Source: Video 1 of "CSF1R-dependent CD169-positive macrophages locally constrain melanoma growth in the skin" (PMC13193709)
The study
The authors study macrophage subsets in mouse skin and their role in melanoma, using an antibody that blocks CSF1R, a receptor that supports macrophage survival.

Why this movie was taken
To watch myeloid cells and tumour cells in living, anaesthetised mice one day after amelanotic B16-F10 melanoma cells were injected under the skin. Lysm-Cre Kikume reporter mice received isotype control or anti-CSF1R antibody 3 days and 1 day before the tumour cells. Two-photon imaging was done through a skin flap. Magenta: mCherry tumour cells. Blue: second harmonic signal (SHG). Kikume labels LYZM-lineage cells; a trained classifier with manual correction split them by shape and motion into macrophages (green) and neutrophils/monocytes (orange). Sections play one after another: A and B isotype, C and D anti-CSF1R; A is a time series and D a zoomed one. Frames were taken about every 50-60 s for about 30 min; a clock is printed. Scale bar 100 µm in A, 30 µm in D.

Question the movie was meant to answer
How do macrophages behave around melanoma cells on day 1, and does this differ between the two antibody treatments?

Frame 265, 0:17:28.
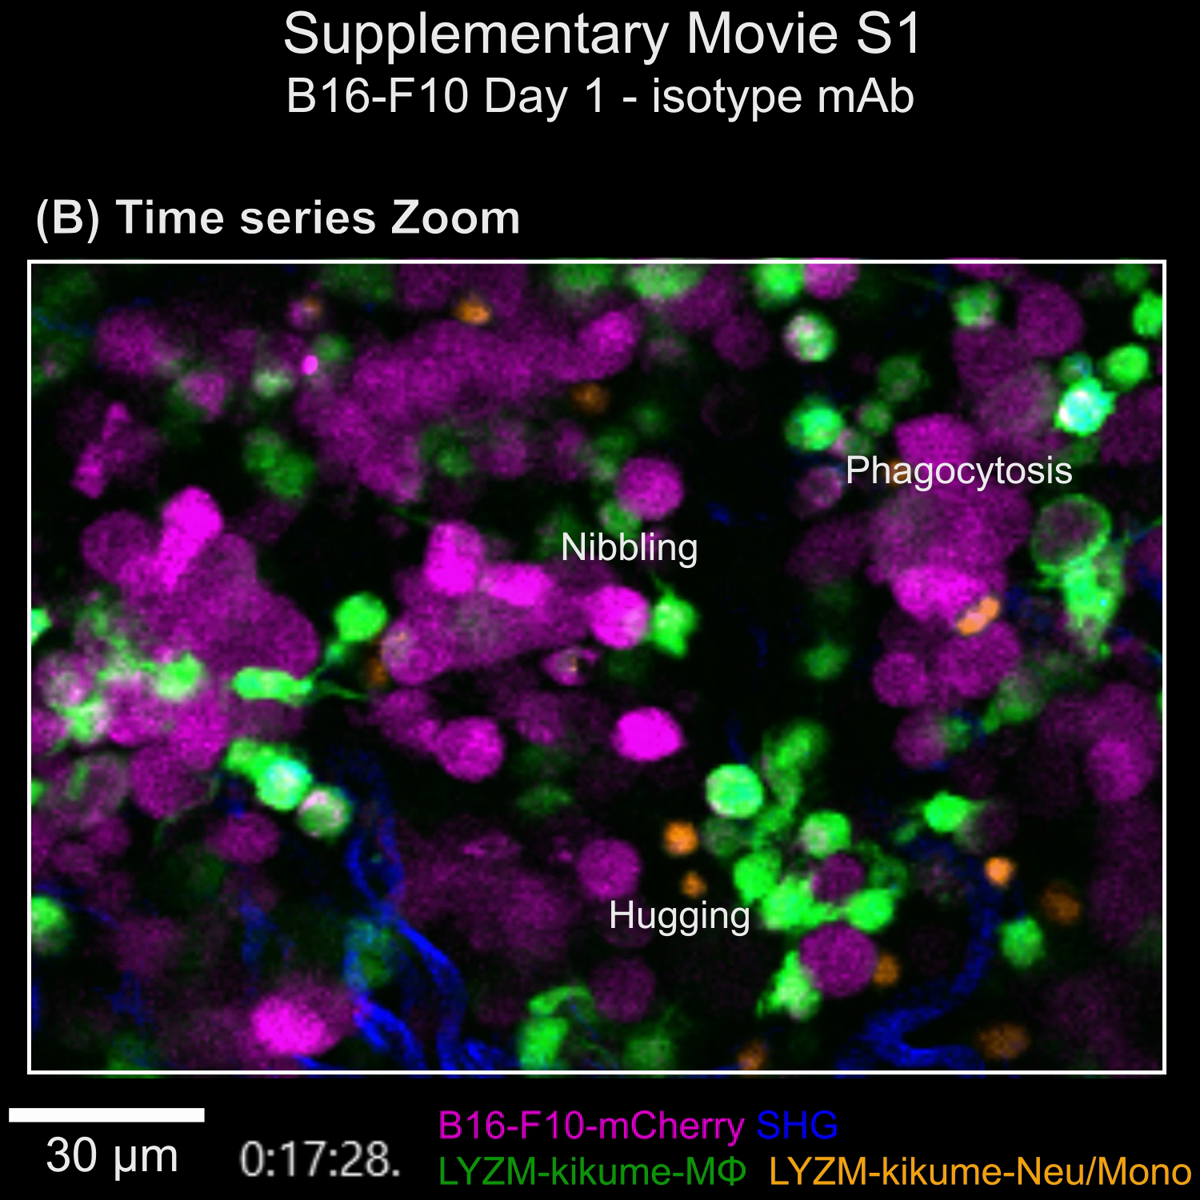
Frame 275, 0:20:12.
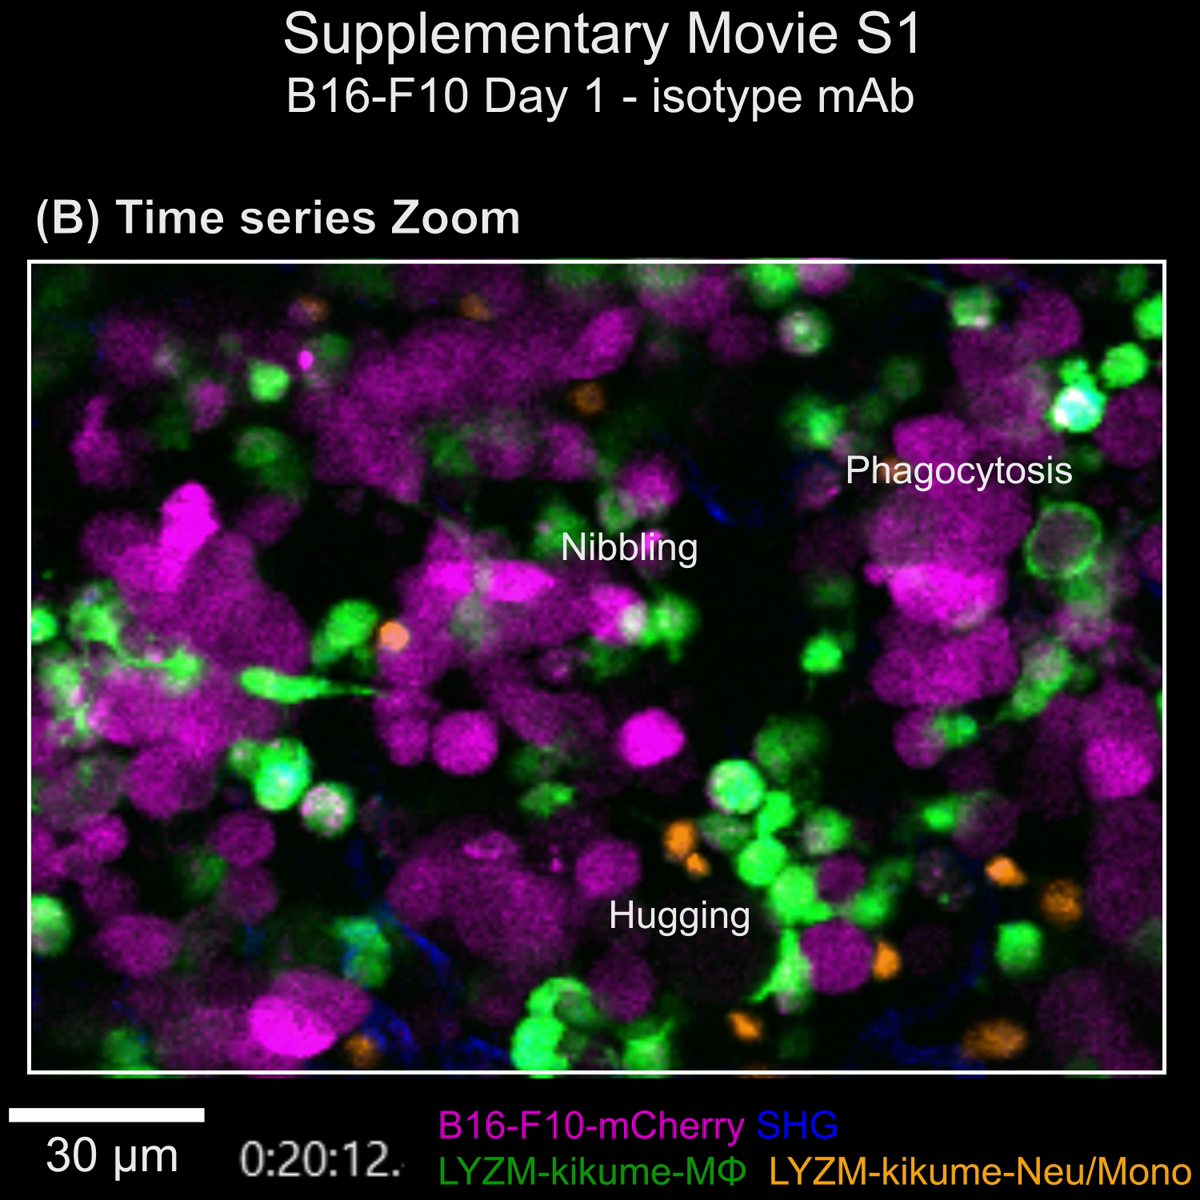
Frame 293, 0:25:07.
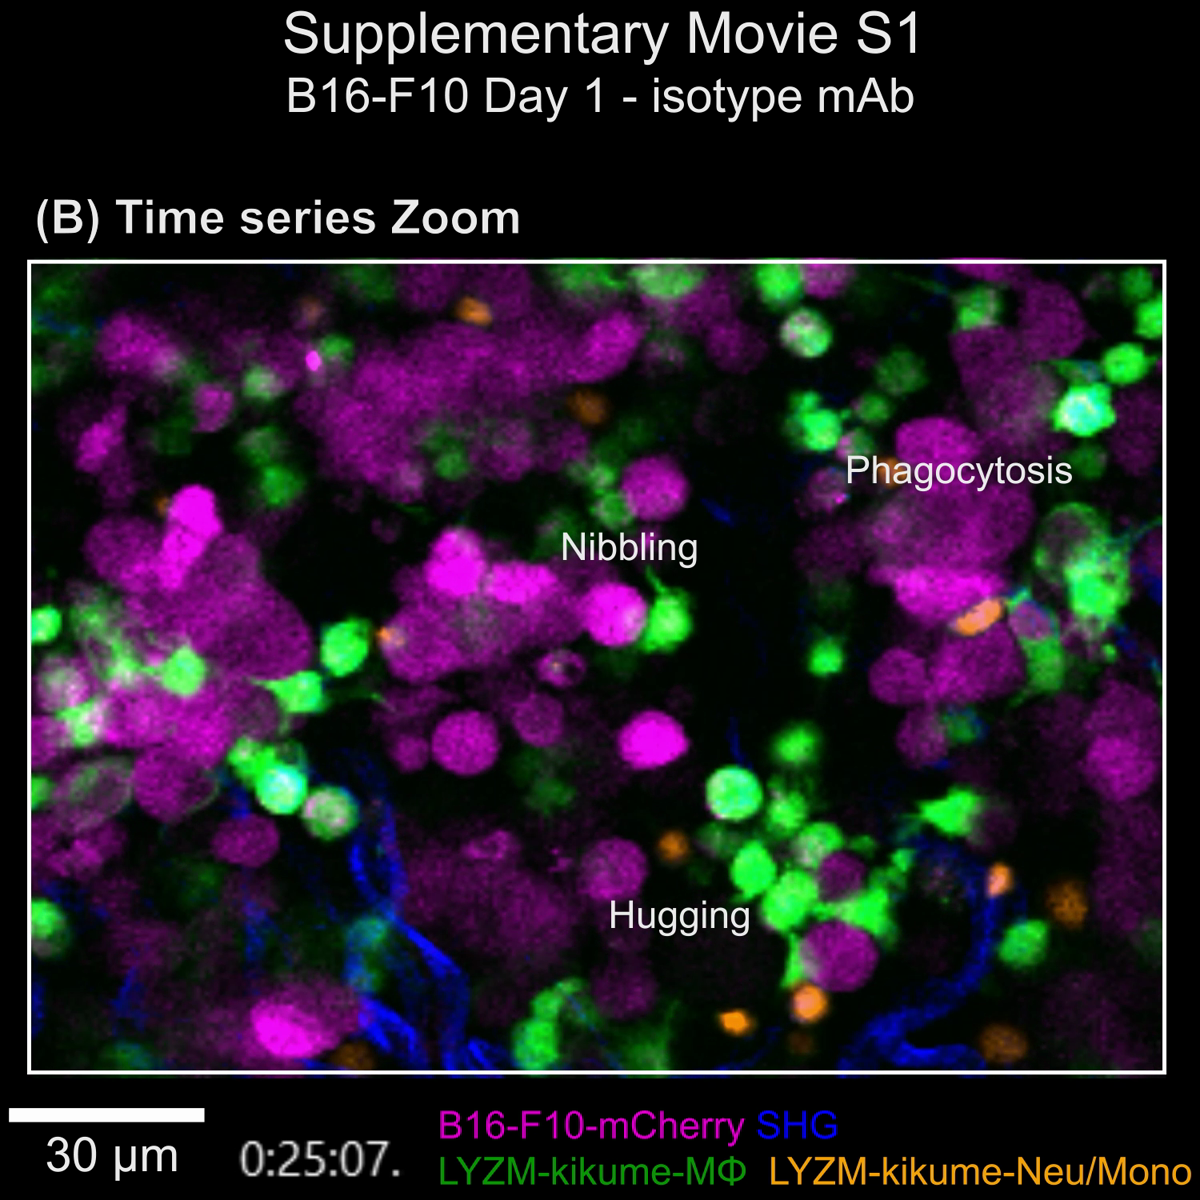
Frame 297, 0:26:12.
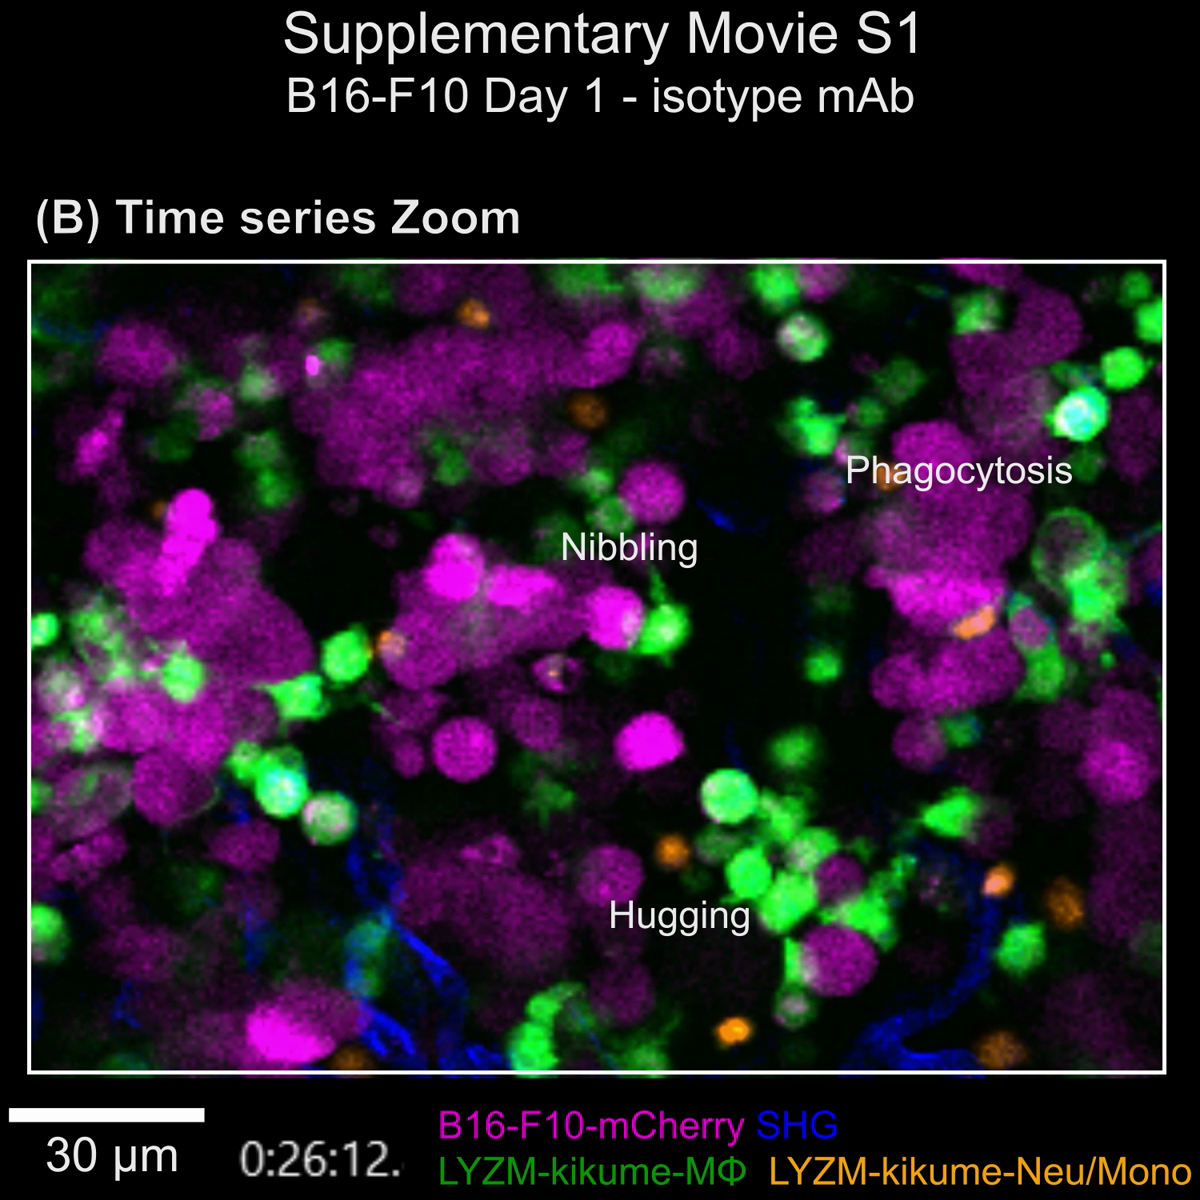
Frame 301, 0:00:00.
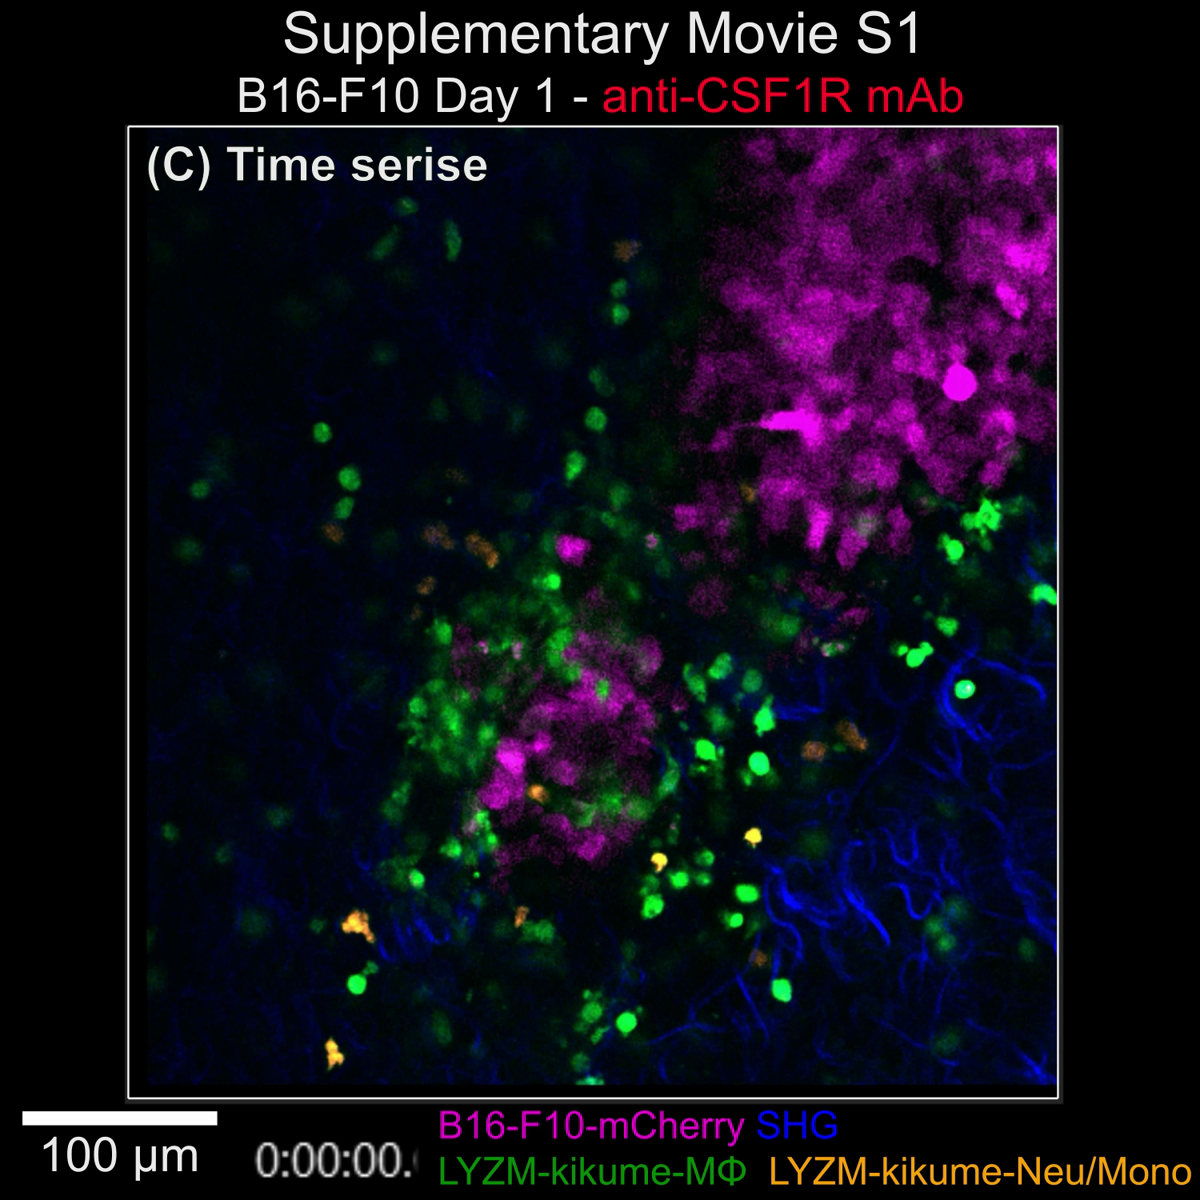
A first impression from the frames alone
A migrating macrophage carries an mCherry body at its leading end and stops beside another cargo-holding macrophage. Seen: between about 17 and 25 min an mCherry-containing body advances about 15 µm with a Kikume-bright body trailing, while neighbouring tumour cells barely shift. By 25:07 Kikume signal borders its far side too, and the cell then halts beside the "Phagocytosis" macrophage. Inference: this is one of the few macrophages that travels, and it does so while loaded. Crawling cells often keep bulky contents behind the front, so cargo in front is unusual. The cell could be pushing or dragging a partly engulfed tumour cell, or two loaded macrophages could be gathering, perhaps for fusion or cargo exchange. Chance meeting in a crowded graft is possible, as is a motile tumour cell with a macrophage following it.

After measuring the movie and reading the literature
Macrophage crawls while carrying swallowed tumour material
In living mouse skin one day after melanoma cells were injected, one of 42 tracked macrophages moved far while apparently holding a red tumour-derived body, and ended beside another macrophage that holds a tumour cell.

What could not be tested comes first. Only one optical plane is displayed, so full enclosure of the body in depth is unproved. Recurrence is untestable: Video 2 has no time series. This is one cell in one field.

Around a one-day-old melanoma graft most macrophages hold position. Under the flank tumour clump one Kikume-positive cell with an mCherry body moves up beside the macrophage labelled 'Phagocytosis'. The body travels 11-15 um from frame 265 to 291, about seven minutes; the range reflects scale bars that disagree 1.4-fold. Adjacent tumour cells barely move. In that window the cell is the furthest mover of 42 Kikume tracks, 63 px against a median of 9. An independent blob finder places a body of steady size, 31-37 px, on the path at 12 of 13 time points; the small red spot of a dim cell ahead is separate at 273. That lowers the chance of a mistaken identity, although unrestricted blob chaining failed.

Two parts of the first account need narrowing. Loading is earlier than stated: the cell is visible from about 7 min, stalls, and at frame 273 shows the body central in a complete in-plane ring. Kikume on the far side at 25:07 is therefore not new engulfment. Cargo-in-front holds at only 4 of 10 time points, with thin Kikume still ahead, and a tip leads again at 295. At 265 and 276 the hollow is weak. A crowded cell changing shape in a gap explains this.

'One of the few that travels' holds for this window: two tracks of 42 exceed 40 px. Over the whole section, without jitter removal, 6 of 65 do, two of them on this cell's path. The second mover in the window has no comparable body, so nothing ties travel to loading. No fusion or transfer is seen, and the halt is two or three time points.

Best reading: a macrophage that had already taken up tumour material crawled with it (about 78%). Bleed-through is unlikely, since the body is redder than the brightest Kikume region. Why it moved, and whether the body was alive, are untested.

The source paper reports mCherry-containing macrophages, and Fig. 4A row a at 0:24 prints this very cell without comment. Migration coupled to engulfment is known in flies and in vitro. Kupffer cells engulf live tumour cells; tingible body macrophages stay put. What remains new is small: one loaded macrophage seen travelling in this setting.

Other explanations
(1) Identity swap with a dim Kikume cell just ahead: its red spot is small (14-20 px) and at 273 a 17-px spot coexists with the 34-px body, whose track continues at the same size. Against me: unrestricted nearest-blob chaining fails both ways, jumping to noise blobs, so continuity depends on the size filter or on hand seeds; steps of 15-20 px per minute are half a body width. About 0.07. (2) Optical-section change: collagen appears at 210-225, so z jitter is real and may explain the cell's first appearance and rising red signal; it does not explain displacement beside static neighbours. About 0.05. (3) Motile tumour cell followed by a macrophage, or a pushed, partly engulfed cell: against, ring at 273; for, no z proof and weak void at 265 and 276. About 0.10. (4) Gathering for fusion or exchange: 1 approach, 0 mergers, 0 transfers by the last frame; no test of chance was possible. Under 0.04. (5) Nucleus with bleed-through: red is higher than in the brighter Kikume region. Under 0.05.

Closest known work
Nearest opened: PMC13193709 (source): the same cell is printed in Fig. 4A and mCherry-containing macrophages are reported; left as new is only that one of them travels about 11-15 um while loaded. PMC7262594 (opened, passages): Drosophila macrophages in vivo migrate toward and envelop corpses by lamellipods, with cups nearly as large as the cell body; same link of movement and engulfment, but fly corpses, and later carriage not found in those passages. PMC13117700 (opened, passages): in vitro phagocytic extension coupled to migration toward the target; needles, not carried cargo. PMC10881399 (opened, passages): Kupffer cells engulf live tumour cells on intravital imaging; carriage not found. PMC7614509 (opened, passages): tingible body macrophages are stationary and capture with processes; contrast. PMC6746390 (abstract only): neutrophil-to-macrophage conidia shuttling; no transfer seen here. PMC7612538 (abstract only): efferocytic macrophages tracked in fly embryos.

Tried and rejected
Whole-image registration was noisy; local neighbours were used. The rim-coverage score failed (1.0 almost everywhere at a fixed threshold), so enclosure is judged by eye. The first tracker (22 px links) broke this cell's track; 30 px links with one-to-one assignment recovered it. Unrestricted blob chaining failed. Over the whole section, without jitter removal, 6 of 65 tracks exceed 40 px in some 7-interval window; two of the six lie on this cell's path, so other movers exist, and section D's median (18 px) is like B's (19 px): no treatment difference in movement is shown. The second mover in the window, near (256,683), shows no comparable body, only a small bright speck at 291, so long movement is not tied to a large cargo. Speed by load was not measured: load cannot be scored reliably in one plane.

